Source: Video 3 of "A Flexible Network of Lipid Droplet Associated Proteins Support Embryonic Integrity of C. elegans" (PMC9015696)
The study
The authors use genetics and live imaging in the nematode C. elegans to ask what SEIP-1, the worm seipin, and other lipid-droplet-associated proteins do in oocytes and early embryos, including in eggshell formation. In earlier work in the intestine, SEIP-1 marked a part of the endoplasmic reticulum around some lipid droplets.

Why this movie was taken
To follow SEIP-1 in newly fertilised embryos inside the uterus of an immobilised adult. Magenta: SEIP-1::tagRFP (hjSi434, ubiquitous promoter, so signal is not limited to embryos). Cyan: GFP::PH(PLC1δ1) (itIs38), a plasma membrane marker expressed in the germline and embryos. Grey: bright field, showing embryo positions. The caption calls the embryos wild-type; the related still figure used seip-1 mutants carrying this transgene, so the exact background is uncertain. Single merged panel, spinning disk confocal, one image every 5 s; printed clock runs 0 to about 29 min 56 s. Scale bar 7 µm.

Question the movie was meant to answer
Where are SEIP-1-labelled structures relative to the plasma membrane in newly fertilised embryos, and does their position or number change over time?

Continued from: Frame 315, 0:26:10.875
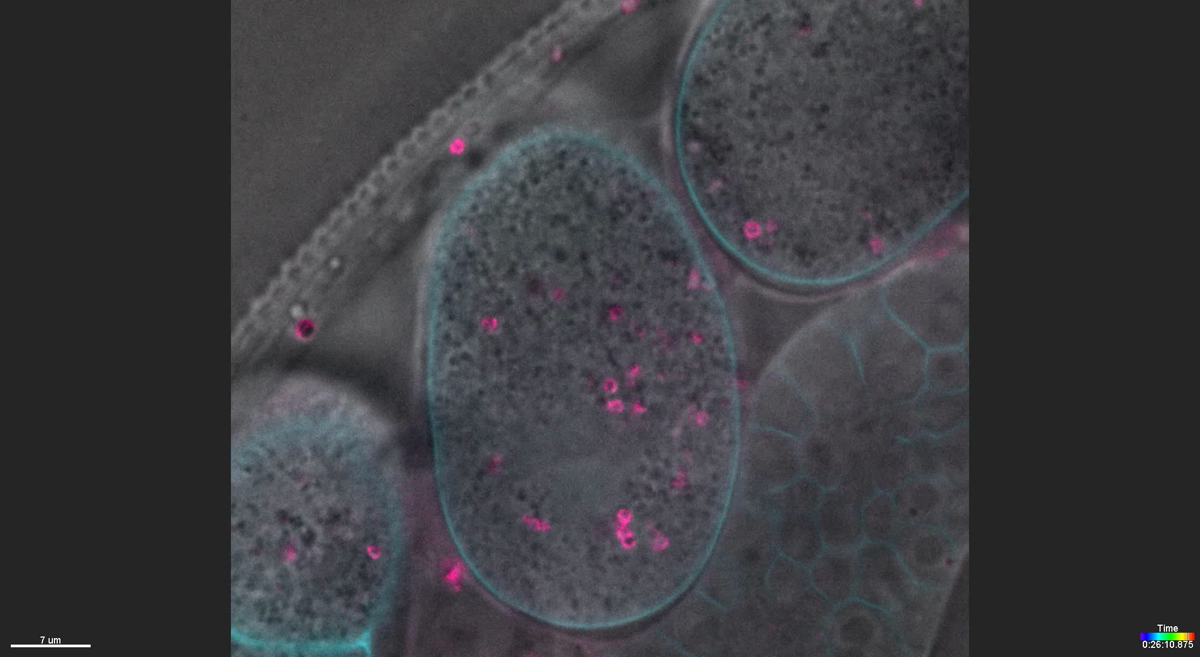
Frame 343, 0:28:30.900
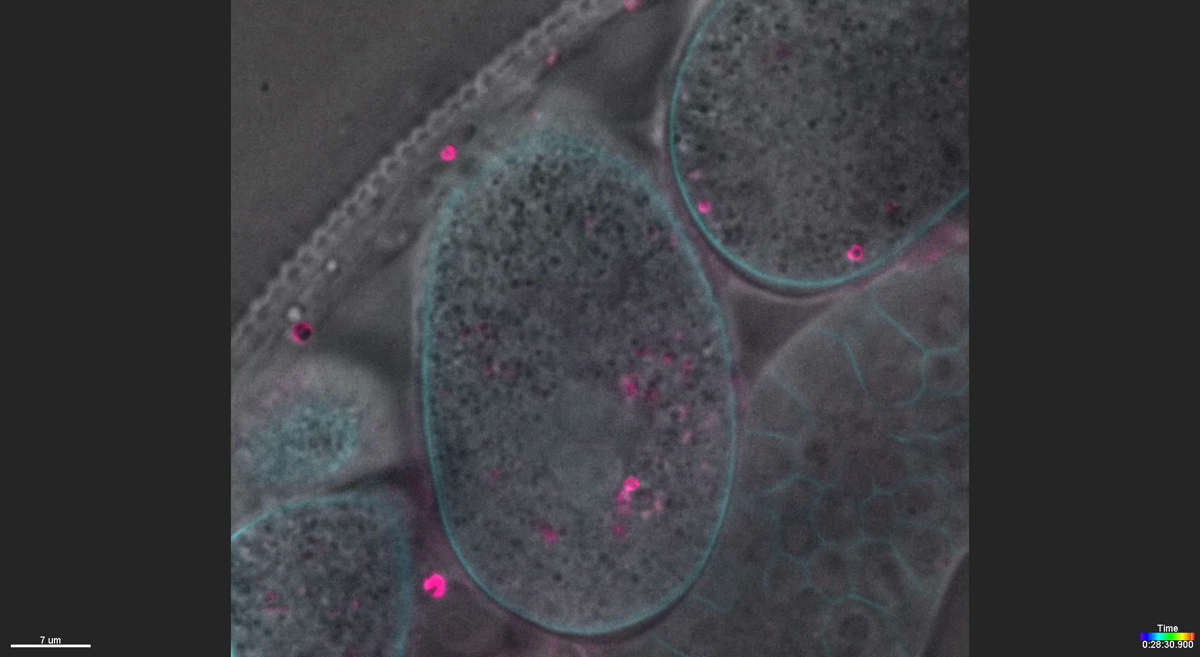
The uppermost embryo now shows two round, clear bodies in its granule-poor zone. A second one joins the first on its rear side by about 27:05, and the pair lie against each other along the egg's long axis, each about 5–6 µm wide, through 28:30. They are most likely the maternal and paternal pronuclei meeting before first mitosis. The pair sits in the half nearer the leading end; in other embryos pronuclei meet in the posterior half (PMC2323969), which supports that end as posterior and makes meiotic streaming an unlikely explanation for the recent flow.

SEIP-1 compartments lie around this region but not within it. The leading stack moves about 3 µm inward, mostly after 27:25, ending beside the nearer pronucleus; microtubule-driven centring or residual flow could carry it. Others fade or appear as pale fragments along the gonad side, while the rear hazes again, so focus explains part of this loss. No fusion is visible.

In the divided egg, the bright GFP::PH boundary swings aside from about 26:35, and by 27:05 a cleft separates a hazy cap from another cell. So fast a change points to rolling, although second-round division would fit the timing.

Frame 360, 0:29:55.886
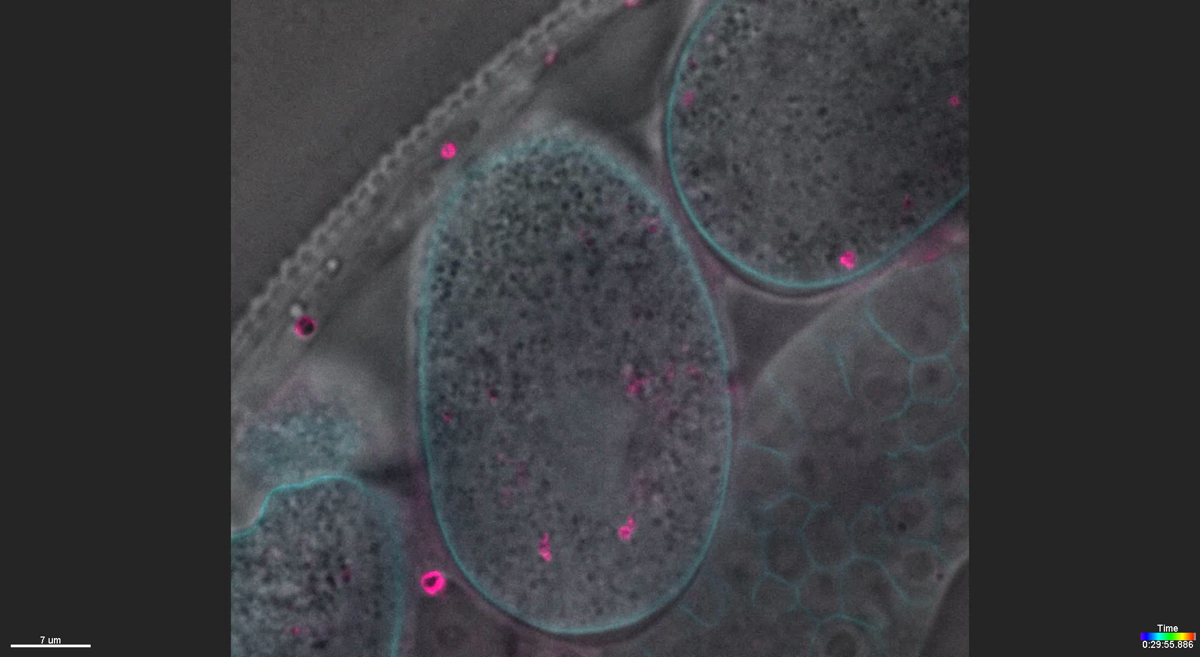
The uppermost embryo's paired pronuclei now look like one elongated clear zone, roughly 10 µm long, with the border between them blurred by 29:55. They may be nearing nuclear envelope breakdown or rotating out of profile; neither envelopes nor chromosomes are labelled, and no spindle or furrow is visible. The zone stays just posterior of mid-egg, so little centring occurs.

The SEIP-1 stack beside the nearer pronucleus fades by about 29:10, while a patch already lying about 4 µm nearer the probable posterior end sharpens into coated rings. This looks more like refocusing than transport. That patch and its neighbour remain deep inside the membrane, and a gonad-side cluster persists beside the clear zone.

The divided egg's visible cell gains a sharp GFP::PH edge facing the hazy cap, developing a slight bend, probably as its surface tilts into profile.

Across the movie, this embryo's SEIP-1 compartments change from a mostly cortical population, nearly nine in ten within 3 µm of the membrane at 6:00–8:00, to a mostly internal one, about one in eight by the end, when the section still passes through the pronuclei. No fusion is visible. Focus changes prevent a reliable count, so release or turnover outside this plane is not excluded.

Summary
In this uterus, a train of eggs carries SEIP-1-coated compartments, mostly rings about 1 µm wide with unlabelled cores, inside a GFP::PH-labelled plasma membrane. The cores could be lipid droplets, as in the intestine, where SEIP-1 cages surround a subset of them (PMC6602954); most cytoplasmic granules lack a coat. The lower egg was already pinched at the start. Its furrow closed across the section by 0:15, reopened from about 2:35 and was gone by 4:40, as in pseudocleavage; it then divided at about 11:05–12:05, with SEIP-1 compartments on both sides of the new membrane.

The uppermost embryo slid along the uterus and was squeezed into a pear by 10:55 as the egg behind pressed in. Jolts at 19:50 and 24:25 carried compartments with the eggs. Between jolts, compartments moved within the cytoplasm, with opposed cortical and deep drift from about 18:25 to 25:20. A granule-poor zone near the leading end moved inward; two clear bodies, probably pronuclei, lay together in it by about 27:05 and had blurred into one elongated zone by 29:55.

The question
SEIP-1 structures lie inside the plasma membrane, and their position changes. In the uppermost embryo nearly nine in ten detected compartments lay within 3 µm of the membrane at 6:00–8:00, about six in ten near 19:00, one in five after 20:00 and one in eight by the end. That rim is about a third of the section's area, so they went from enriched near the cortex to depleted there. The section kept its width and ended passing through the pronuclei, so the shift is probably real, though tilt contributes. One well-tracked cluster sat 1–2 µm from the leading membrane at 19:30–21:00, then lay about 4 µm deep, still coated, at 23:05. The older lower egg had deep compartments from the start, which fits. I saw no fusion or release. Total number cannot be judged from one plane: the count in view rose about threefold from 19:00 to 25:00, then fell.

If first division comes about 40 min after fertilisation (PMC5603424), this embryo was fertilised roughly 5 min before the movie; an estimate of flow starting near 30 min (PMC13630317) gives about 12 min. The early cortical phase therefore probably overlaps meiosis, when the eggshell layers form, but no meiotic event is resolved.

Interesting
First, opposed flow carries SEIP-1 compartments rearward at the cortex and forward deeper while the population turns internal. With pronuclei later nearer the leading end, this fits polarising flow with the posterior leading. I am moderately confident of the flow, less so that it causes the shift; imaging SEIP-1 with PAR-2 and myosin in z-stacks, then depleting NMY-2, would test it.

Second, the lower egg pinched right across before dividing, as does an egg in the companion wild-type movie, whereas the uppermost showed no pinch by pronuclear meeting. Pseudocleavage may vary, or the furrow may lie out of plane. Confidence is low. Z-stacks of myosin in dissected and in utero embryos would show how much uterine squeezing adds.

Third, SEIP-1 rings often touch and travel as clusters without visibly merging (20:20–23:05, 26:10). They may be tethered, perhaps through shared ER. I am fairly sure of the clustering, unsure of the cause. Fast volumetric imaging with ER and lipid-droplet markers would show whether the coats are continuous and what the cores contain.

